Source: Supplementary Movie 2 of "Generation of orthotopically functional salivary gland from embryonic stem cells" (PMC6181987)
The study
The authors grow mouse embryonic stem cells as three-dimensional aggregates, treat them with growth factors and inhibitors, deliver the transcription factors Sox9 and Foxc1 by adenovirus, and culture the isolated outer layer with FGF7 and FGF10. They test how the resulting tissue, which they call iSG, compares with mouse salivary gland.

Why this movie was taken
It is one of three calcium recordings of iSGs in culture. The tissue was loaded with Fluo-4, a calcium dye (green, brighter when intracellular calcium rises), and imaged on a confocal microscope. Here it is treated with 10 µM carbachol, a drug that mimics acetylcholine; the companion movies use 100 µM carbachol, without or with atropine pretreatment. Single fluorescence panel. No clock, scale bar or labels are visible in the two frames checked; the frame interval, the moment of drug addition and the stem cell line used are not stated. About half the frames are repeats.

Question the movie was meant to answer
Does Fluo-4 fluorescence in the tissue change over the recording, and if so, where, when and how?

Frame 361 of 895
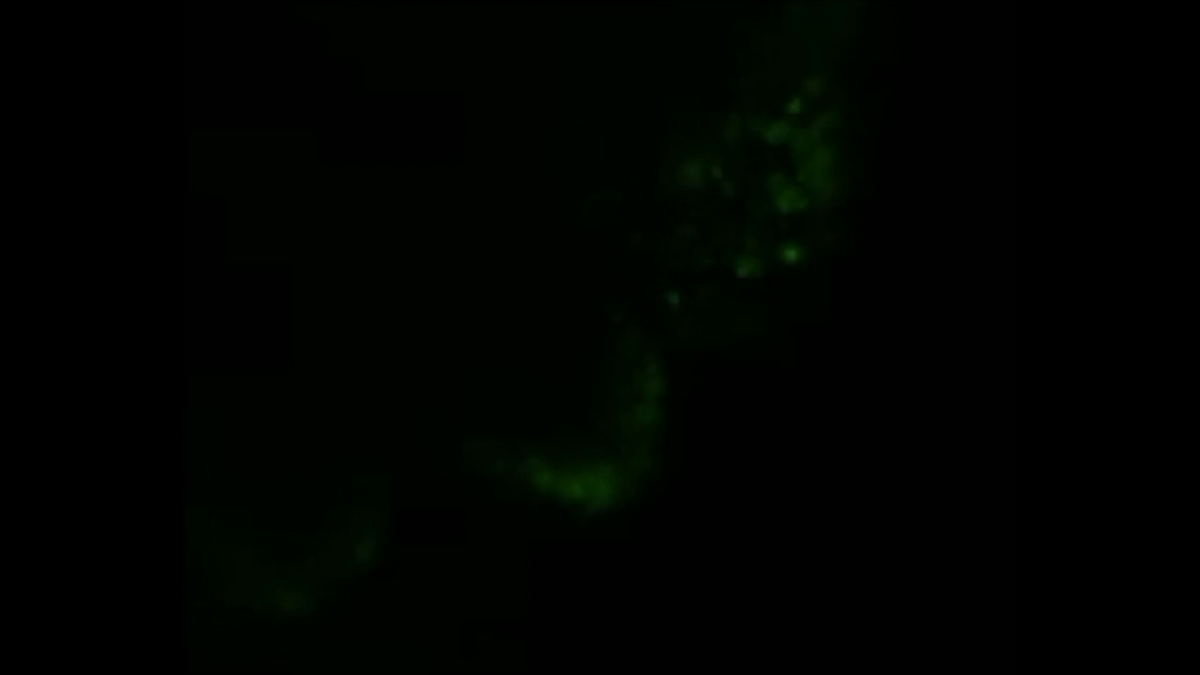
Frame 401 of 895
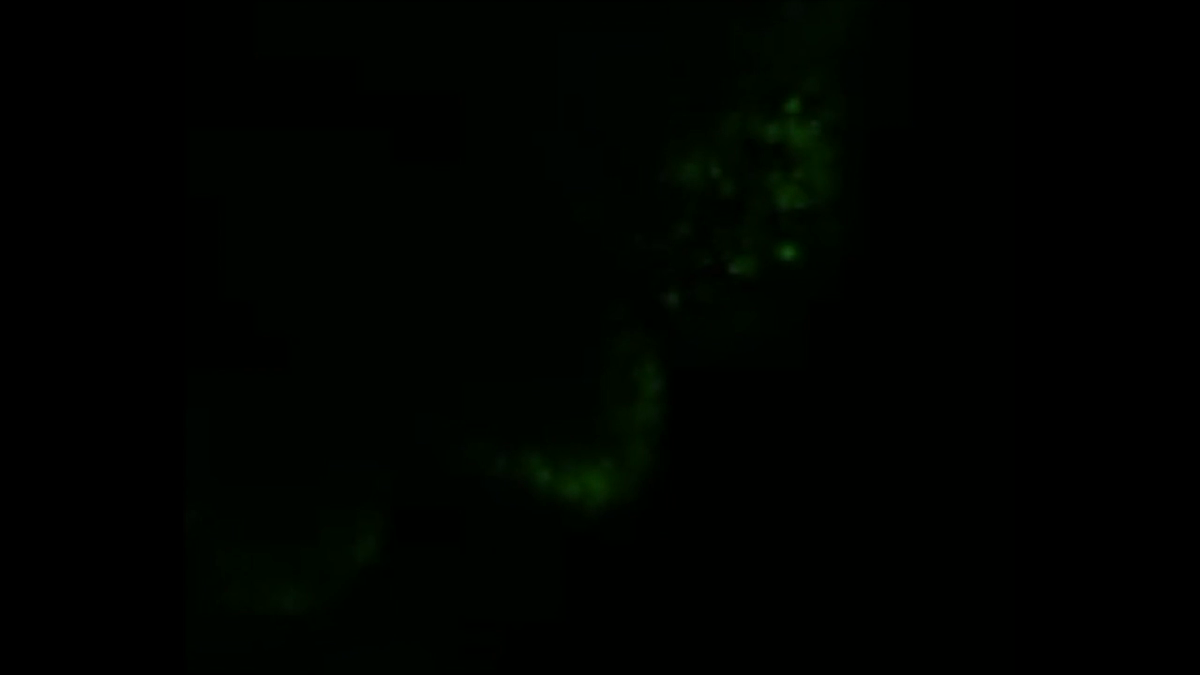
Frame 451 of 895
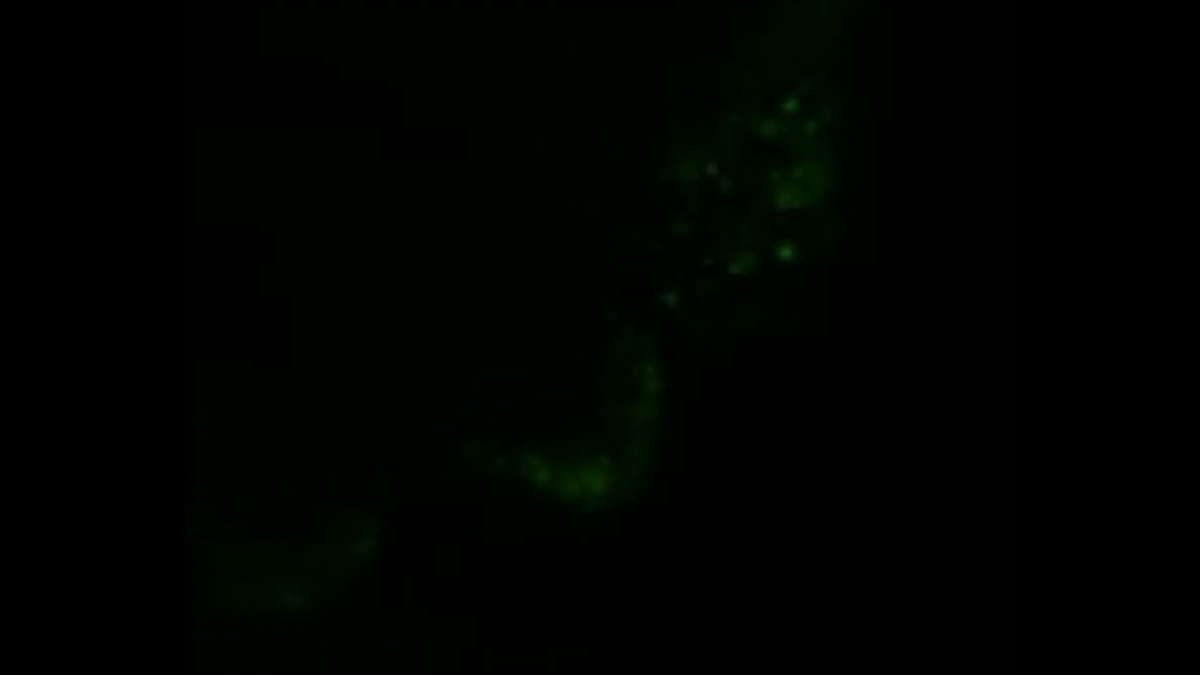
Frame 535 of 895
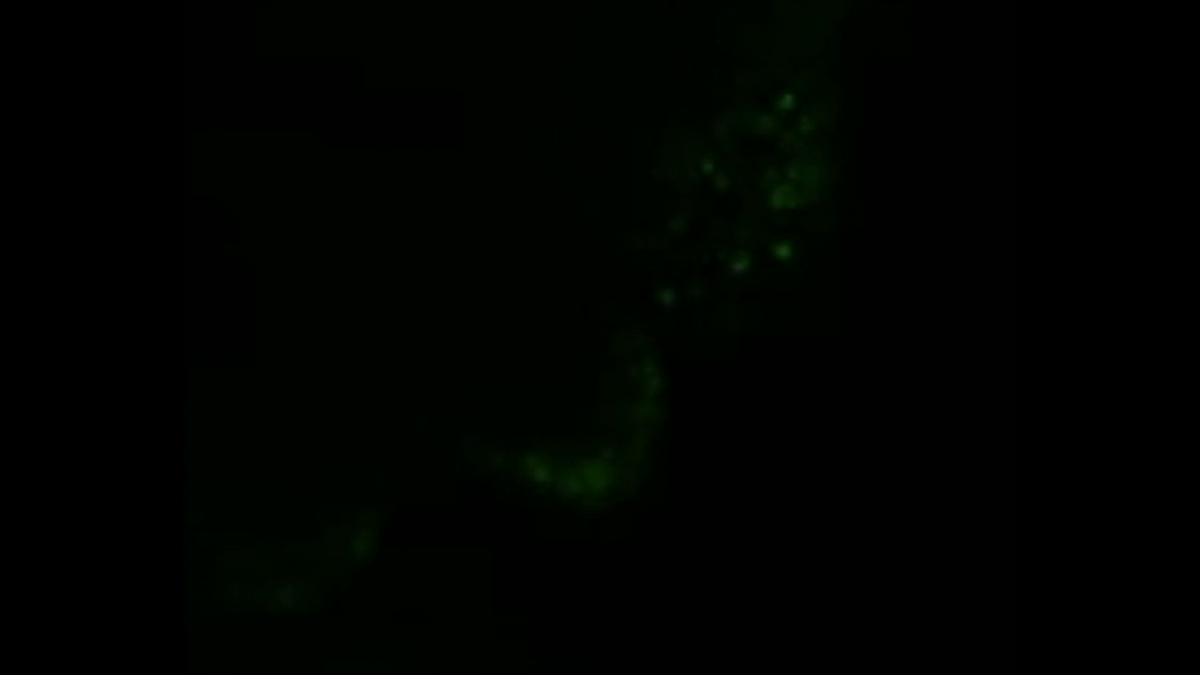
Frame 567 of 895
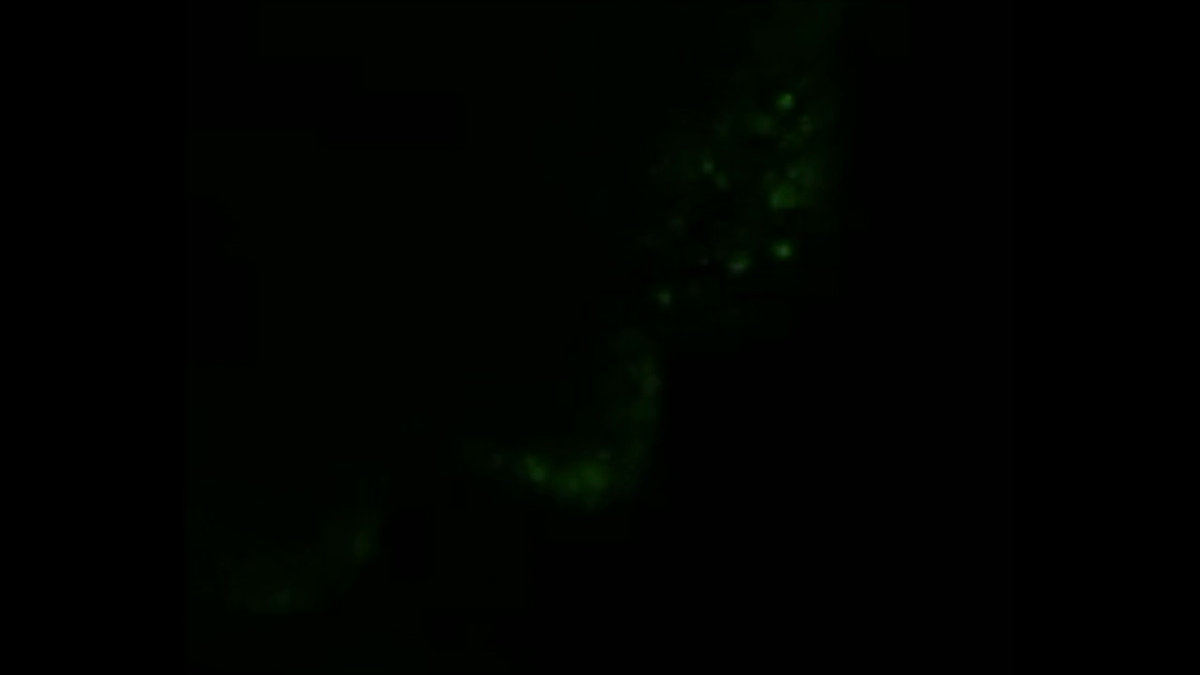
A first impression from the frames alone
Repetitive calcium spikes begin in one place only after the tissue-wide response has started to fall. Seen: four abrupt rises at about frames 363, 401, 437 and 489, each decaying more slowly. The first exceeds anything this site reached in the main rise. Later spikes shrink, and the last gap is longer (about 38, 36, then 52 frames). Neighbours do not follow. Frame 399 is quiet and frame 401 is bright, so onset takes only a few frames; at 401 the bright area is a short strip, so two tightly coupled cells are possible. Known: salivary acinar cells and a salivary duct line both oscillate under muscarinic agonist. Inference: calcium high enough to inhibit IP3 receptors may have held off spiking, and falling drive then let this site into its oscillatory range. A pacemaker-like cell, or one with a different receptor or store balance, is the alternative.

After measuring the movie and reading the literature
One spot fires four fading calcium spikes late
After a drug made most of a lab-grown salivary gland light up with calcium once, one cell-sized spot out of 27 measured, which had brightened only weakly at first, fired four separate calcium spikes while the tissue was calming down, each smaller than the last.

Untested first: there is no drug block, calcium-free control, cell marker, z-stack or replicate field, so only the event itself can be established, not its cause.

In the 10 uM carbachol movie the tissue brightens once, peaking near frame 320, then declines. Against that hump, one cell-sized spot of 27 sites fires four separate calcium spikes. After drift correction the peaks are at 363, 401, about 436 and 489, with dF/F 1.21, 1.04, 0.77 and 0.65; each rises in 2-4 frames and decays with tau of 6.1-6.7 frames. Centroids agree within about 3 pixels and no neighbour follows. Movement and video keyframes do not explain them. The observation is confirmed.

Several measurements narrow it. The site's own part in the main rise is weak: it gained 5 grey levels while adjacent blobs gained 17-26, within the range of its flanks. The proposed mechanism, calcium so high that IP3 receptors were held inhibited, needs a raised plateau that I cannot identify. However, with heavier smoothing the site gains 48% and counts as a responder, so a small response is not excluded. Spiking is also not confined to the falling phase: a left-edge site spiked at 291 and 305 during the rise. The gaps are 37, 35 and 54 frames, so slowing rests on the last gap alone. A lower spot has a slow second rise at about 455-490, so late activity is not unique to this site.

I read the train as a late-responding cell or coupled pair firing ordinary spikes that run down (inference). Fig 3f suggests 0.6-0.8 s per frame, hence gaps of tens of seconds. The nearest known result is HSY salivary duct cells, where carbachol spikes shrink and spread apart without calcium entry, though over about 20 minutes (PMC5310762). Bath calcium here is unknown. Patchy, delayed responses are known in submandibular gland under weak stimulation (PMC8352588).

Focal drift is the main rival: the tissue slides throughout, so earlier spikes could have been out of plane, although a template search found none. Spontaneous activity cannot be excluded from one cell.

No such train appears among 17 sites at 100 uM or 15 with atropine; one atropine site at the image edge has three scattered hits, judged an edge effect. The paper plots smooth averages and does not mention spikes. What is new is only the setting, seen once: a new case of a known kind, of modest interest.

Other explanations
1. First reader's idea: high calcium held spiking off until drive fell. Against: no clear local elevation to fall from, and the baseline moved only from 19.6 to 19.2 before the first spike. For: a 33-48% rise is present at the site, most simply blur but not proved so. Untested; about 15%.
2. The cell spiked all along and drifted into, then out of, the focal plane. For: steady drift, x moving about 7 px between frames 250 and 360; shrinking amplitude would fit exit. Against: no blurred precursor; nearby landmarks stay visible. It explains when spikes are visible, not the spikes. About 15%.
3. Movement or flicker: shift per step at the spikes 0-0.54 px, the largest just before 363; neighbours do not change with it. Under 2%.
4. Video compression: keyframes at 333, 379, 427 and 475, none at a spike. Under 2%.
5. A ductal, myoepithelial or non-epithelial cell with its own rhythm: compatible with the best explanation; cannot be tested here.
6. Spontaneous spiking unrelated to the drug: no spike in about 350 earlier frames, but one cell cannot settle it. About 10%.

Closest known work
Nearest: PMC5310762 (opened): HSY salivary duct cells, carbachol oscillations, modelled period 35-62 s; amplitude falls and gaps lengthen without calcium entry over about 20 min. Same agonist, spike type and run-down pattern. Left as new: only the setting, one late solitary site in stem-cell-derived salivary tissue spiking while its neighbours recover.
- PMC8352588 (opened): mouse submandibular acini; repeated carbachol transients from 25 nM (~0.2 Hz) in a minority of cells, 'peak and plateau' at high dose; in vivo, patchy responses with long latency at weak stimulation. Differs in faster spikes, much lower dose, latency of seconds.
- PMC9165796 (opened): pancreatic acini, synchronised within but not between acini. Another gland.
- PMC8305080 (opened): pancreatic acinar cells at 25 uM ACh plateau with only weak oscillations.
- PMC10940492 (opened): carbachol-evoked repetitive chloride current spikes, mouse submandibular acinar cells; electrical readout.
- PMC9174290 (opened): salivary organoids, Fluo-4 by flow cytometry with carbachol and atropine; no single-cell time course in the passages read.
- PMC12373179 (abstract only): stochastic IP3-evoked spiking in HEK293 cells.

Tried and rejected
- Compression keyframes, drift jumps and background flicker as causes.
- Hidden earlier or later spikes: matched template negative, while the same measure recovers all four spikes.
- Other trains: the blind detector ranks these four first but misses close spikes such as 291/305. The per-site count recovers both known cases (4 and 2) and adds two single hits, at 303 and 355, that make no train.
- A slow second rise at about frames 455-490 at two lower spots (full frame about x 749, y 266 and x 744, y 262, probably one cell), with a small later bump near 710, is not a spike; calcium and movement were not separated. It shows that the field has other late activity.
- Onset direction within the site: differs between spikes and too few frames.

